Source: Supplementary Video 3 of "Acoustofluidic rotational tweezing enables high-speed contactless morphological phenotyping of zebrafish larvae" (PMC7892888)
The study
The authors use acoustic waves to create a single streaming vortex in a fluid channel, intended to rotate anaesthetised zebrafish larvae without contact. Larvae are imaged from many angles on a conventional microscope, and 3D models are computed from the 2D silhouettes.

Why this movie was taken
It is part of the check of the 3D reconstruction. It covers one rotation cycle of a 5 days post fertilization larva of the 2CLIP line, Tg(fabp10:DsRed; ela3l:GFP)gz12. DsRed (red) marks the liver and GFP (green) the pancreas; bright field shows the body. Left half: microscope images. Right half: projections of the reconstructed model. In each half, top is the merged field, middle the body in bright field, and bottom the liver (left) and pancreas (right) separately on black. The three light fields were recorded one after another and aligned by angle. Voxels were 20 µm (body) and 5 µm (organs) per side. A real rotation takes about 1 s; no clock or scale bar is shown in the frames provided, and playback speed is not stated.

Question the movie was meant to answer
How do projections of the 3D model compare with microscope images of the body, liver and pancreas at the corresponding viewing angles?

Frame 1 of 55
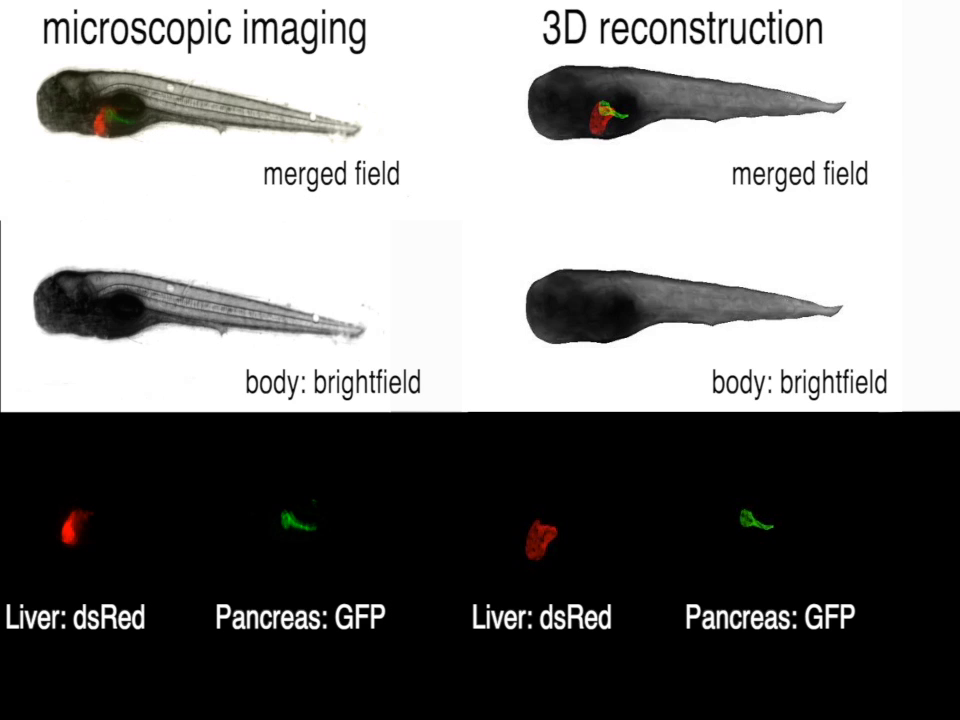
The larva is an anaesthetised 5-day zebrafish whose digestive glands are already differentiated. Hepatocytes switch on fabp10 and carry DsRed, while the acinar cells of the exocrine pancreas switch on ela3l, an elastase gene, and carry GFP. In larvae of this age, the liver handles lipid and other metabolism and makes bile, and the pancreas makes digestive enzymes; both drain into the anterior gut. The two glands sit asymmetrically: a large left liver lobe, a shorter right lobe, and a pancreas just behind that right lobe on the right of the gut (PMC2564926). Their apparent overlap should therefore depend on viewing angle. Acoustic streaming is meant to roll the fish passively about its long axis, testing whether a model built from silhouettes recovers that arrangement.

Here the larva lies roughly side-on, its notochord running straight along the trunk and the vent notching the ventral edge. The dark oval behind the head is probably the gas-filled swim bladder, perhaps with remaining yolk. The liver hangs ventrally just in front of it, and the pancreas tapers tailward from a broader head. The model keeps this order, but its liver covers about a fifth more area and overlaps the pancreas more, and its body lacks the notochord and muscle detail, as expected when outlines supply the shape.

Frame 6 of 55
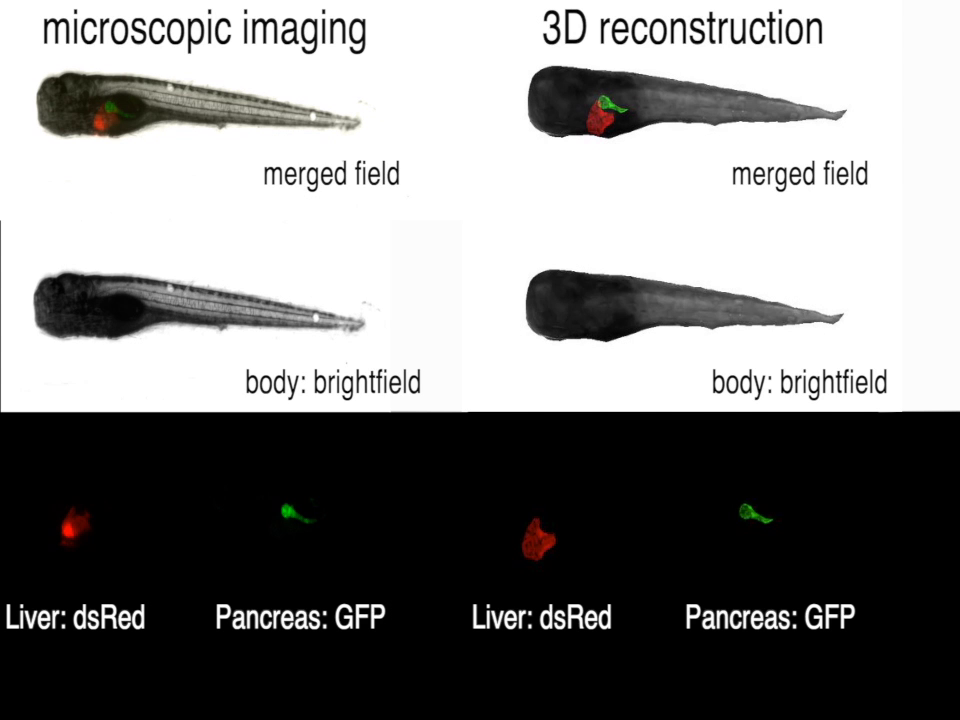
The larva is rolling about its long axis. Streaming probably drives the turn, since an anaesthetised fish should not be swimming and its trunk stays straight. A row of dark spots, probably the melanophores of the dorsal stripe, now lines the upper trunk, and a bump that may be the far eye rises over the head. Both suggest the back is tilting into view, although transmitted light alone cannot show whether it tilts toward or away from the objective.

The roll separates the projections of the two glands. The pancreatic head now sits dorsal to the liver. The liver's bright core shrinks to about half its area while the whole DsRed patch hardly changes size, so the patch looks broader and more evenly lobed. Reporter turnover is far too slow to explain this within a roll of about a second, so changing tissue depth and light path are likelier causes. The model reproduces the separation as its overlap shrinks, but its liver remains about a quarter larger and lacks the bright core.

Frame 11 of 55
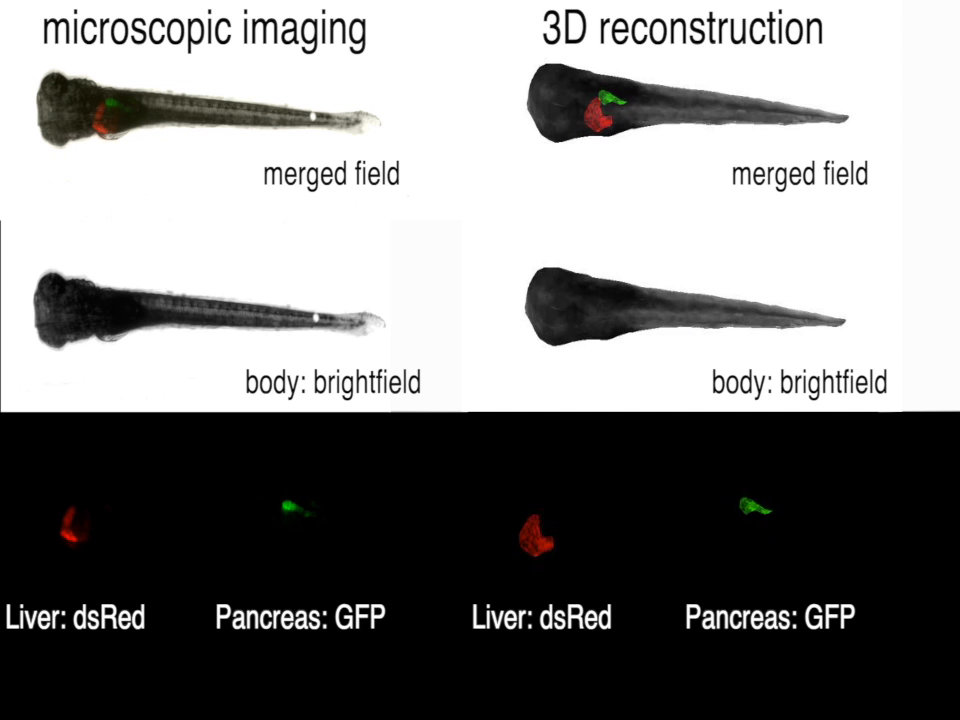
The larva has rolled most of the way from side-on to a view along its back-to-belly axis. Both eyes now bulge from the sides of the head, a thin curved fold that is probably a pectoral fin stands out from the flank beside the liver, and the melanophore row has moved in toward the trunk's midline. The median tail fin, which would be edge-on in a full back-to-belly view, still fans out, and a pale strip of trunk remains, so the roll is probably not yet finished.

The glands now lie largely on opposite sides of the midline, matching the known left liver and right pancreas. If the image is not mirrored, we are looking at the back; if it is mirrored, at the belly, and this outline alone cannot decide. DsRed collapses from a patch with a bright core to a crescent, and GFP fades along the pancreatic tail, probably as the swim bladder, pigment and focal depth change what is collected. The model keeps the arrangement and the widened head, but its liver stays broad, with only a notch, and it lacks the distinct eyes and fins.

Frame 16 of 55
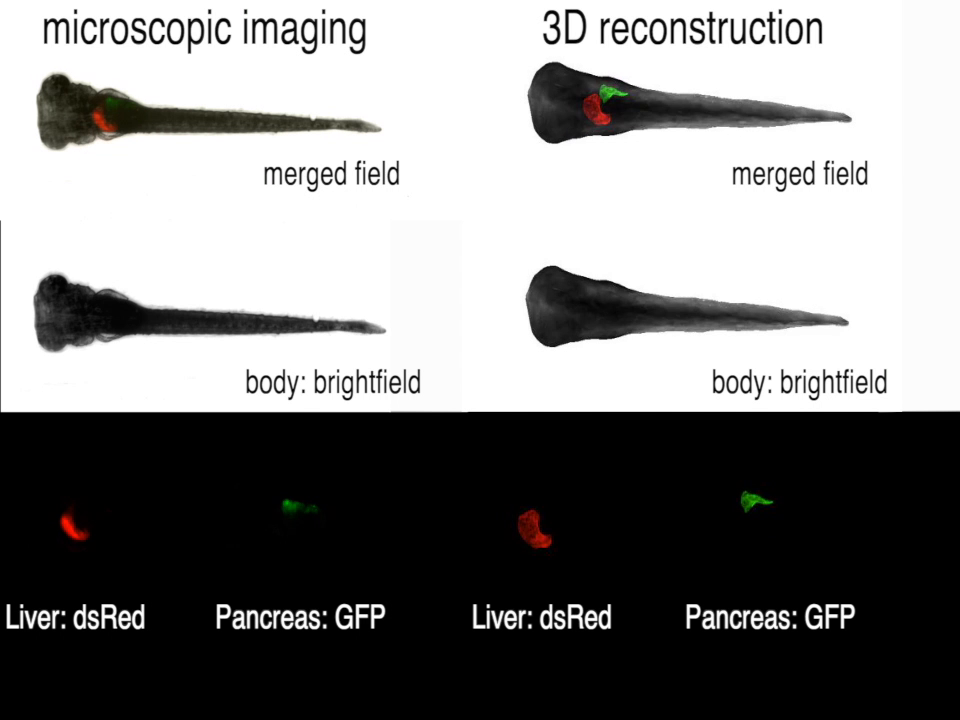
The larva completes the turn into a back-to-belly view. The tail fin collapses to a thin blade early in this interval, as a flat median fin should when edge-on, and curved pectoral fins stand out on both flanks. The trunk also narrows and darkens, probably because light now crosses its deeper axis, with muscle, notochord and the dorsal and ventral melanophore stripes stacked in one path.

The liver and pancreas stay on opposite sides of the midline. DsRed brightens into a compact outer crescent while GFP grows dimmer and blurrier, so the pancreas probably lies behind more pigmented or scattering tissue, or out of focus. The model liver narrows to a kidney shape, now closer to the observed crescent; its pancreas stays crisp because surface rendering ignores that attenuation, and its body still lacks separate fins and eyes.

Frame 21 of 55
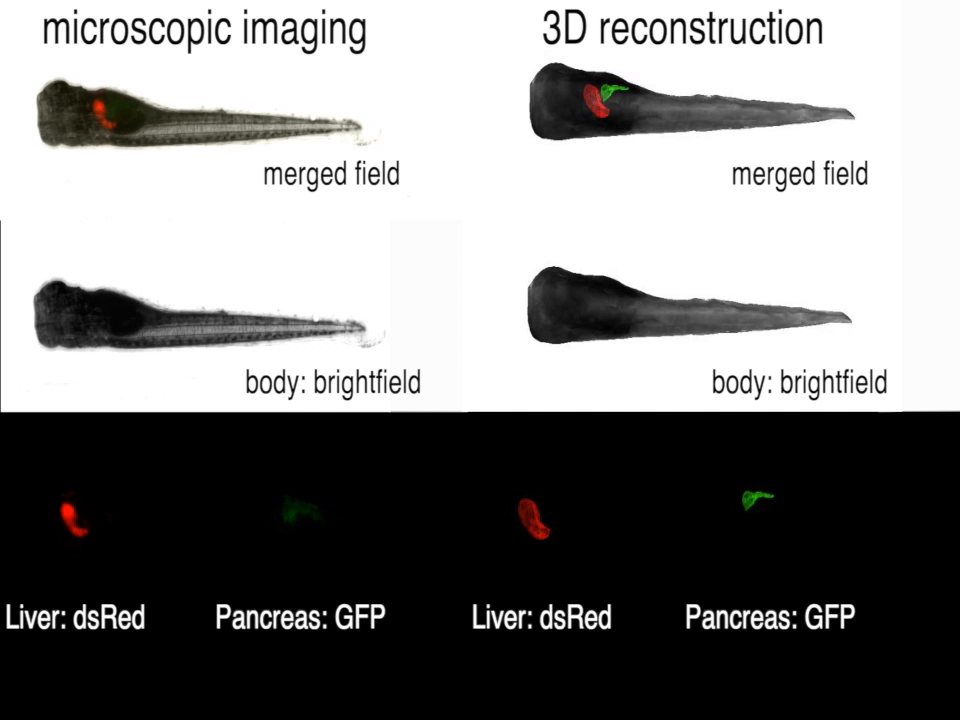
The larva has rolled beyond the back-to-belly view toward its opposite flank. The notochord re-emerges as a pale rod as light again crosses the thinner side-to-side axis, and the median tail fin unfolds early in the interval. The probable dorsal melanophore row has crossed the trunk to the edge opposite the bulging belly, and a dark oval, probably the swim bladder, reappears behind the liver. The second eye and pectoral fin now largely merge into the body outline.

DsRed stays bright as the liver shifts toward the belly contour, while GFP falls late to a faint haze, its peak now about a third of what it was in the back-to-belly view. The pancreas probably lies behind the swim bladder, pigment or thicker tissue. This pairing bears on which side faces us: a mirrored image would now be turning the left flank toward us, with the larger liver lobe near and the pancreas far, as the brightness suggests. An unmirrored image would be showing the right flank and predicts a clearer pancreas. The model follows the belly swing and elongated liver but keeps a sharp pancreas and omits the translucent fin.

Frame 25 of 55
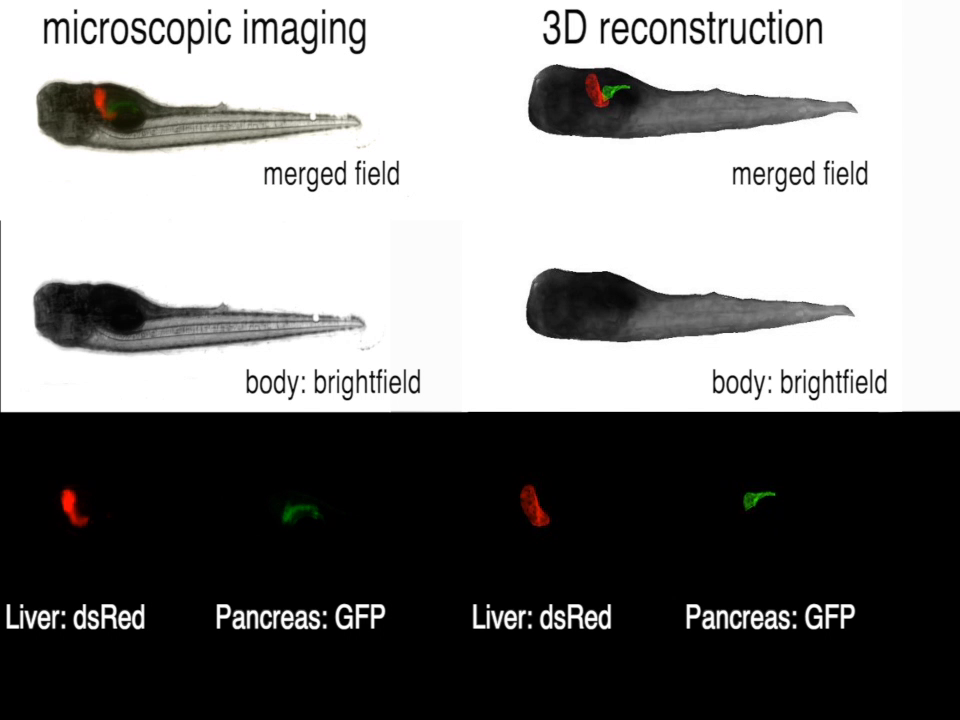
The larva rolls into a nearly side-on view of its opposite flank, with the belly now uppermost. The notochord and the muscle beside it clear as light crosses the thin trunk, the dorsal pigment row thins toward the back edge, and a small projection, probably the vent, comes into profile on the ventral contour. The probable swim bladder now forms a distinct oval.

GFP stays faint at first, then recovers into an arched band along the ventral side of that oval, while DsRed narrows into a tall band reaching the belly contour. Acinar cells could not rebuild GFP this fast, so the roll has probably cleared the light path or improved focus. The GFP returns spread out rather than sharp: its total is about 85% of that in the opening side-on view but its peak only about 60%. Light scattered on its way from the far side of the gut could do that, so the recovery does not show that the pancreas-bearing right flank faces us.

The model recovers the vent-like bump and brings the pancreas against the liver's dorsal end, but its pancreas tapers straight tailward rather than arching.

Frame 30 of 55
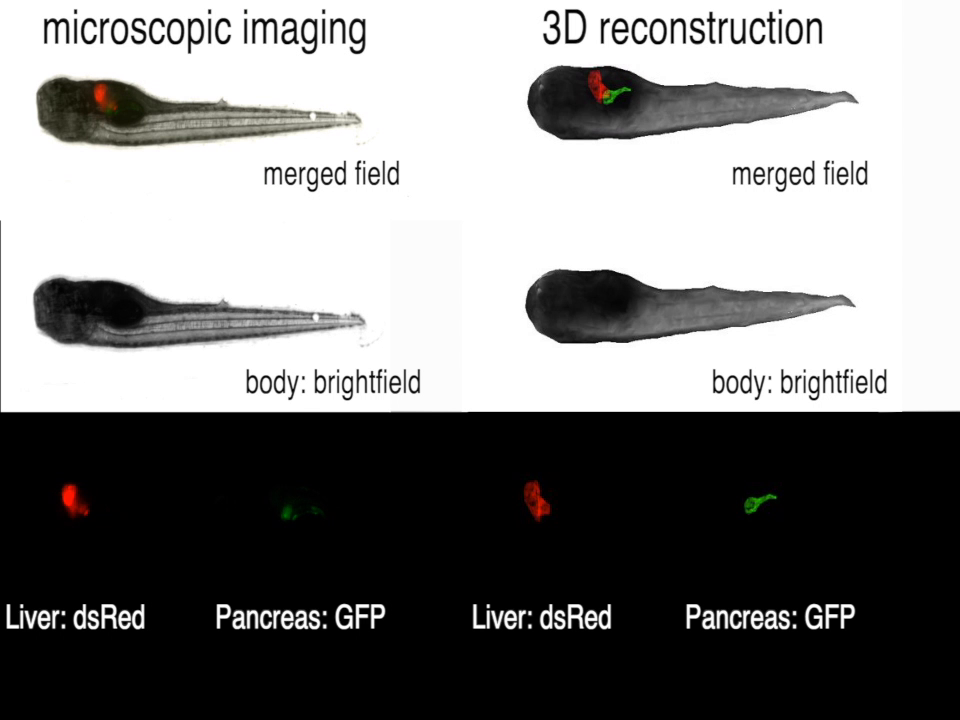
The larva rolls through its side-on pose and begins to leave it. The trunk is clearest midway through the interval, when the notochord, muscle and probable vent are all in crisp profile; by the end the back pigment is starting to move inward again. The turn is about as large as in other intervals, but a thin trunk changes little in appearance near side-on, whereas the glands, buried beside the swim bladder, change a great deal.

GFP from the acinar tissue fades steadily to less than half, and its arch breaks into a faint spot near the liver and dim patches tailward. The pancreas has not fragmented; swim bladder, pigment or a shift in focus is probably hiding parts of it. Rapid reporter loss is unlikely, and so is bleaching, given the earlier recovery. DsRed peaks midway and stays bright, gathering into a compact lobe toward the belly with a dimmer dorsal extension. A well-lit liver beside a poorly seen pancreas fits the left flank facing us, as in a mirrored image, though depth and focus could also produce it.

The model's pancreas stays continuous and overlaps the liver's dorsal end more. Its liver is larger than the bright lobe but close in area to the whole DsRed patch.

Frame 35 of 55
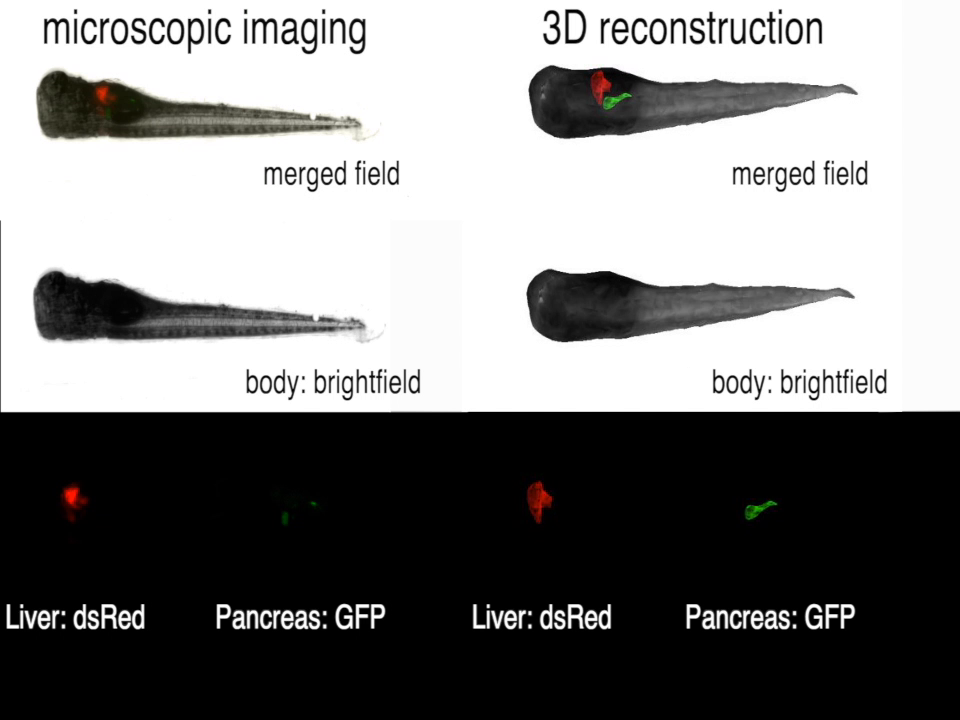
The larva rolls out of its side-on pose and begins turning toward a second view along its back-to-belly axis. A bump, probably an eye, rises beyond the head with a notch behind it, the probable vent slips out of profile, and the pale notochord narrows as the dark spots along the back edge move inward. Pigment and muscle are probably starting to overlap in the light path again.

GFP drops to two isolated specks while the gland itself must still be there, so most of the acinar signal is probably blocked or out of focus. DsRed also loses about a third of its signal and shrinks into a wedge with only a faint dorsal extension, so the liver too is incompletely seen.

The model, by contrast, keeps both glands whole. Its pancreas nearly clears the liver, which develops a tailward notch resembling the observed wedge. A silhouette from this angle alone would badly underestimate the pancreas, so other views must supply its shape.

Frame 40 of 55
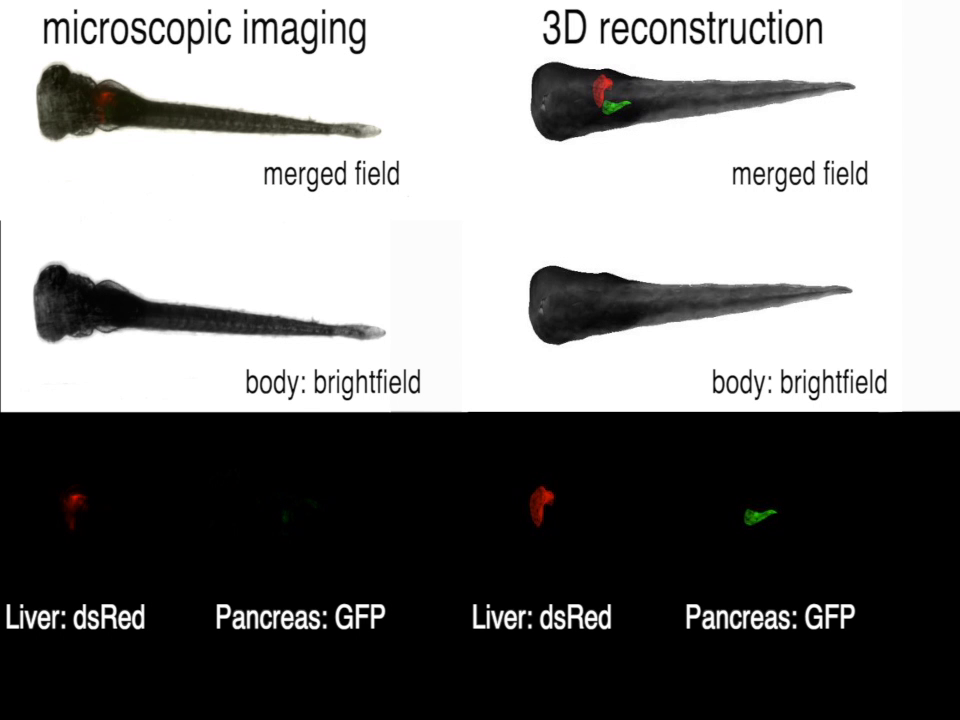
The larva nearly completes its turn into the second back-to-belly view. Paired eyes and curved pectoral fins emerge on both sides, and late in the interval the notochord disappears into a dark trunk while the tail fin narrows, though it is not yet a full blade. The body is probably not changing shape: its stacked muscle and pigment obscure the notochord again. The late change looks abrupt because each microscope image is held for two or three frames, so it says nothing about uneven streaming.

DsRed halves, dimming from a compact core to a soft, hooked band mostly on one side of the midline, and GFP almost vanishes from faint patches across from it. That both glands fade together fits a view through the back, where muscle, pigment and swim bladder lie over them. The left-right layout then requires a mirrored image; unmirrored, this would be a belly view, in which both glands should be better exposed. Defocus remains a possible cause.

The model's liver becomes similarly hooked, but its pancreas remains whole and distinct fins are still missing.

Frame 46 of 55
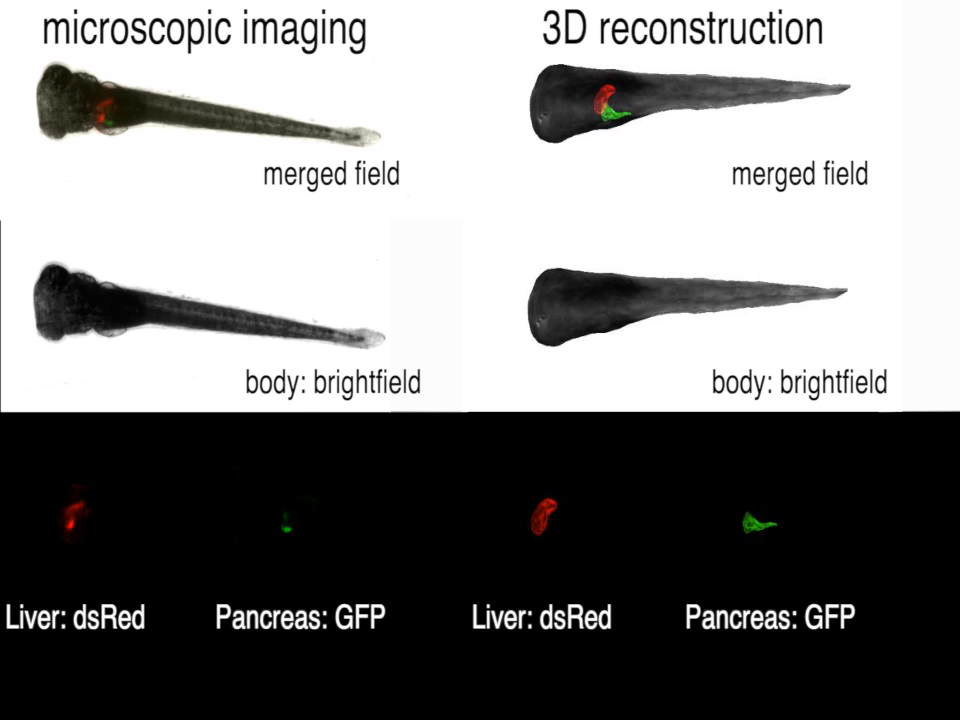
The larva rolls through its second back-to-belly view and starts toward the side-on pose where the movie began. The median tail fin thins to a blade partway through, marking the moment it is edge-on, then fans out again. Both eyes remain visible, and the pectoral fin on the pancreas side now stands out more clearly.

Once past this view, both glands brighten. DsRed gathers into a bright core near the midline, and GFP returns as a compact spot beside it, probably the pancreatic head, while the tail stays dark. Acinar cells cannot remake GFP this fast, and bleaching would not reverse, so the head has probably come into focus or cleared covering tissue. The tail may lie deeper, behind gut or swim bladder. If the image is mirrored, the fish is turning from its back toward its right flank, which would bring the pancreatic head, just behind the right liver lobe, to the near side first.

The model's pancreas broadens at its head and starts to overlap a bean-shaped liver, matching the observed closeness, but it keeps the tail that the microscope misses.

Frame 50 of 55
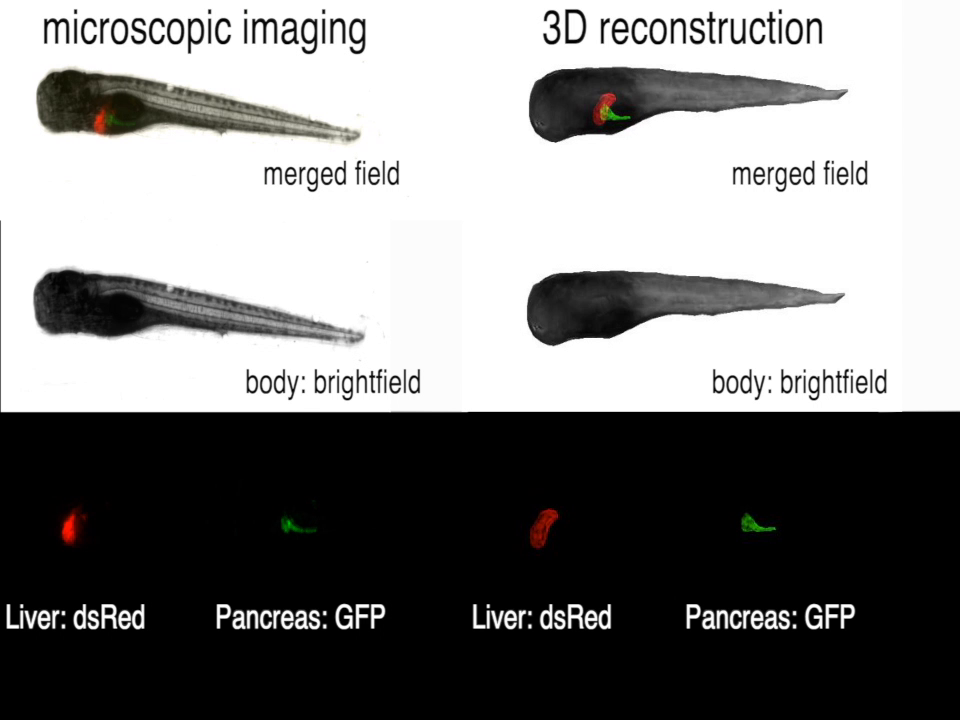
The larva rolls from its second back-to-belly view toward the side-on pose where the movie began. The notochord brightens first as light crosses a thinner trunk. The swim bladder, if that is the dark oval, then stands clear of the trunk muscle, the paired eyes and fins merge into the outline, and a probable vent appears on the belly edge. The roll is shown as two similar steps with images held between them, so the pauses are not stalls of the fish.

GFP spreads from the pancreatic head into a continuous tail beneath the oval, so the tail was hidden rather than absent. DsRed loses its dorsal arm and condenses toward the belly, nearly doubling in total signal, probably as focus and overlying tissue change. Such a clear pancreas suits a right flank turning toward us, which requires a mirrored image. An unmirrored image would be showing the left flank, farther from the pancreas.

The model now matches the pancreatic taper, and its liver is similar in area to the DsRed patch, but it keeps the dorsal arm that has dimmed in the microscope and overlaps the pancreatic head more.

